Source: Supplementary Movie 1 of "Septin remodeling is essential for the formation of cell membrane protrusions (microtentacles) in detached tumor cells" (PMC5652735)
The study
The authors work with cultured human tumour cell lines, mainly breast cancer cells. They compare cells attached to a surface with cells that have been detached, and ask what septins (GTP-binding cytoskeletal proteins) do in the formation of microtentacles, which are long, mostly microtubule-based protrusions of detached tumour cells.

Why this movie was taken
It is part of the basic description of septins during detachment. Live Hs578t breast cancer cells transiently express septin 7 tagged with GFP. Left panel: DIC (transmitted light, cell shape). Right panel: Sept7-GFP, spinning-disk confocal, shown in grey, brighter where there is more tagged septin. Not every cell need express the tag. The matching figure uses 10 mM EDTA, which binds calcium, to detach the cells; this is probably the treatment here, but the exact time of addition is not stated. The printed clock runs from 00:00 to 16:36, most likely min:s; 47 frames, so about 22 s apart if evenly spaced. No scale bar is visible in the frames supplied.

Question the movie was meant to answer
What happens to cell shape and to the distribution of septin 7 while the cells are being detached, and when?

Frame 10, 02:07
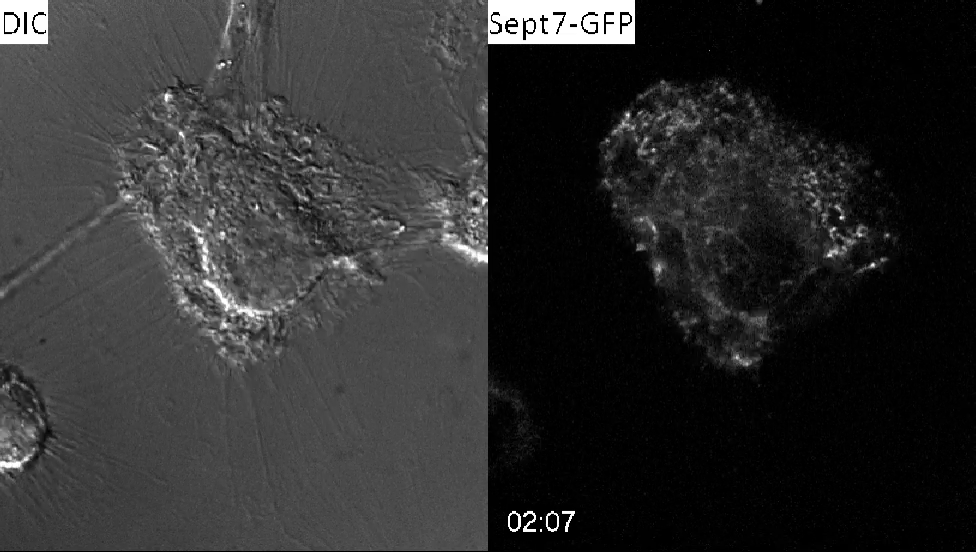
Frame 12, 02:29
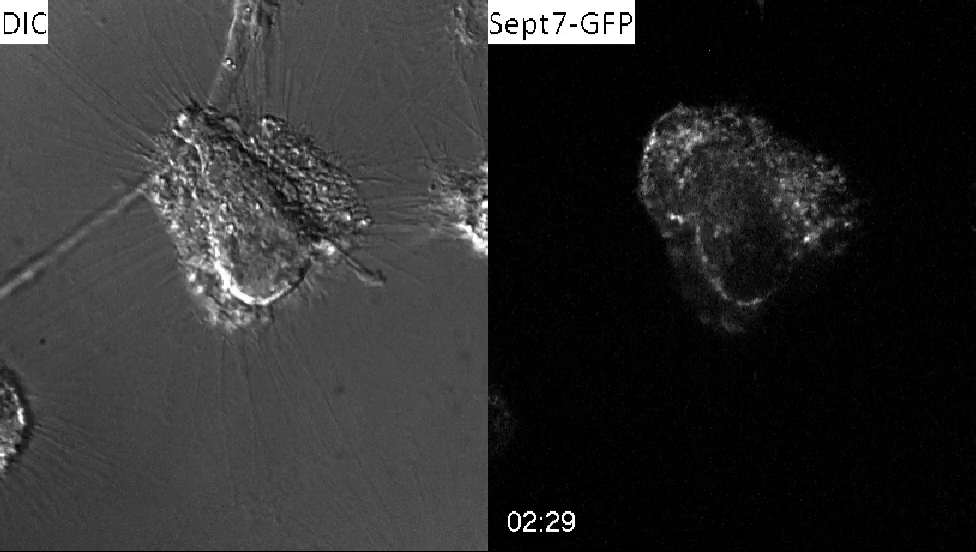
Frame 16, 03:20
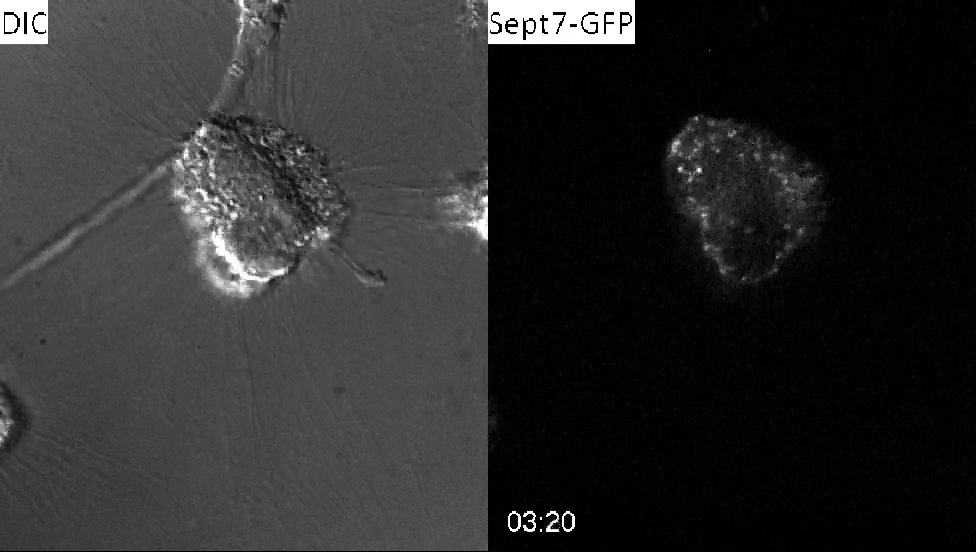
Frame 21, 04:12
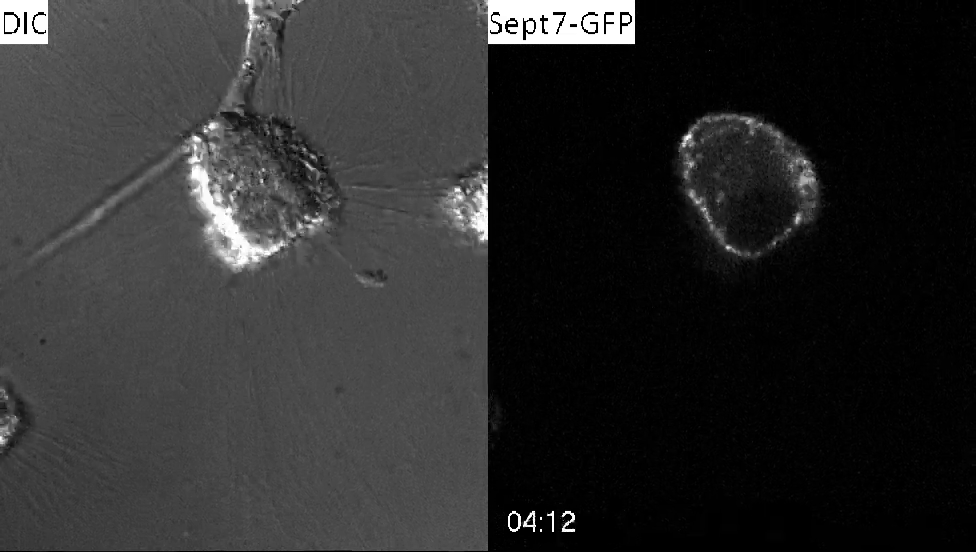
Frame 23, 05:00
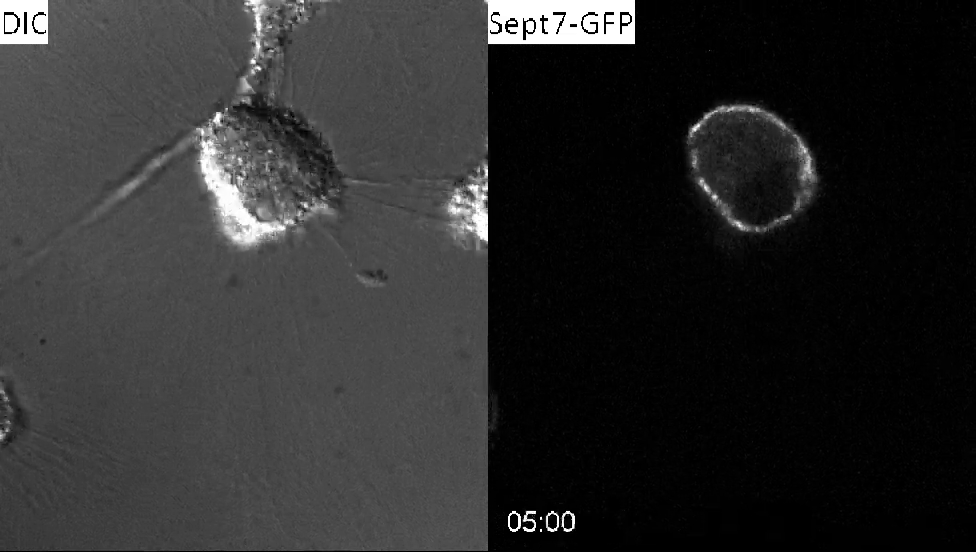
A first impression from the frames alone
A nearly closed septin shell emerges from scattered dots within about 30 s, after the fastest shape collapse. Seen: at 03:20 the signal is mostly separate dots and a beaded arc. By 03:40 an outline is emerging, and by 03:52 it is nearly closed and brighter while the interior does not brighten. The fastest loss of spread area is already over. Inference: fibre loss and shell assembly may be two separate steps, with an intermediate pool of clusters or short filaments captured by the cortex or membrane once it curves or relaxes. Known: purified septins can prefer micron-scale membrane curvature, although a whole rounded cell curves only weakly. The alternative is that the walls become steep and the plane cuts them edge-on.

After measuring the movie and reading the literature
Septin outline sharpens as a detaching cell rounds
As one breast cancer cell let go of the dish and rounded up, its septin 7 signal changed from scattered dots to a bright outline over about two minutes, a change the authors already describe and which a single optical slice cannot tell apart from the slice starting to cut steep cell walls edge-on.

The tests that would decide this finding - a membrane marker, z-stacks, photoconverted septin, or actin and curvature perturbation during detachment - do not exist for this movie. What can be said is what one optical plane shows in one cell.

Seen: as the Hs578t cell rounds, septin 7 goes from dots to an outline. Between 03:20 and 03:52 rim/interior rises from 1.87 to 3.23 and the share of perimeter standing out from 0.43 to 0.89, while the interior does not brighten (second method). The main loss of footprint is over by then. But the change runs from about 02:49 to 05:00; the 30 s are its steepest part, and frame 19 is itself a brief bump. Nor does it start from dots only: an arc already lies around the thick nuclear part about a minute earlier, inside the DIC edge.

Inferred: a septin-coated surface looks like dots when sliced face-on and like a line when sliced edge-on. The thick part showing a line first, with blurred signal outside it, fits that. Movie 4 supports it: in 2 of 2 cells the interior pattern is lost at the same moment, across a 64 s gap, while areas barely change and the rim appears, in steps shared by both cells. This looks like a moved plane making dots into an outline, and it means that Movie 4 cannot serve as an independent confirmation.

Against this reading: the main movie has no comparable collapse of the interior pattern and no visible refocus, though those tests are weak; DIC shading does not follow the rim frame by frame. The fluorescence budget cuts both ways: over frames 16-19 the core loses too little to feed the rim, over frames 15-20 it loses enough. Summed rim signal is nearly the same at 02:49 and 05:16 while the cell shrinks, which also allows compaction of septin already at the membrane. SEPT2 is spotty against a membrane dye in detached cells, so septin is not just a membrane outline. I put geometry as main cause at 55%, late capture 25%, compaction 15%. Curvature capture is untested and unsupported here.

Not new: the authors state that filament disassembly was followed by translocation to the membrane, and Figure 2D shows fragments, partial rim and ring in 2 other cells. A related fibre-to-cortex move follows membrane injury.

To decide: image a membrane dye in the same plane, or z-stacks, from 02:29 to 05:00. If the dye sharpens alongside septin, the separate step falls; if septin over dye rises at the wall after fibres are gone, it stands.

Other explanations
1. True late capture of clusters/short filaments by membrane or cortex after fibre loss, about 25%. For: dots precede rim; rim brightens, interior does not; frame 15-20 budget allows it; authors state disassembly then translocation. Against: an arc is already present a minute earlier; one plane, one cell, no marker.
2. Compaction of septin already under the membrane as the outline shrinks, about 15%. For: summed rim signal is nearly unchanged from 02:49 to 05:16 (508,573 to 482,713) while area falls 22,750 to 14,098. Against: it dips and recovers in between, including a rise in the window.
3. Curvature capture, under 5%: no measurement here supports it; arc present while the cell is still angular.
4. Refocus, scaling or saturation as sole cause in the main movie, under 5%: not seen in checks, but the focus tests are weak. In Movie 4 a plane change is likely.

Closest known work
Nearest: PMC5652735 (opened, the source): same cells, same order, fibres then fragments then membrane. Left as new: only the measured time course in 1 cell and the geometric confound; no new biology.
PMC11387490 (opened, passages): septins leave stress fibres for submembranous knobs and loops with F-actin and myosin IIA 5-15 min after membrane injury; different trigger, local domains, not a shell.
PMC9481927 (opened, passages): septins, notably SEPT9, in mitotic rounding; earlier cortical location of septins 2 and 9 cited; different process.
PMC10281262 (opened, passages): septin sensing of micron-scale curvature in vitro; background only.
PMC8714119 and PMC6345803 (search abstracts only): septin clusters before a filament network in sea urchin contractile rings; curvature sensing by yeast septins.

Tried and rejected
Signal budget as proof that the core cannot feed the rim: used in my first draft, withdrawn, because it reverses when frames 15-20 are taken instead of 16-19. Debris contrast as proof of constant focus: downgraded, no positive control; the frame 29-31 drop coincides with dimming of the DIC lamp level. Cell-free DIC correlation in a check was dominated by the moving cell edge. The dark triangle from frame 22 is probably uncovered debris, not a focus sign. DIC shading as a proxy for wall steepness: shared trend only. Dim neighbour as replicate: signal about 0.6-1.5 grey levels in the relevant frames, too faint. A check returned no output; rerun as a check.

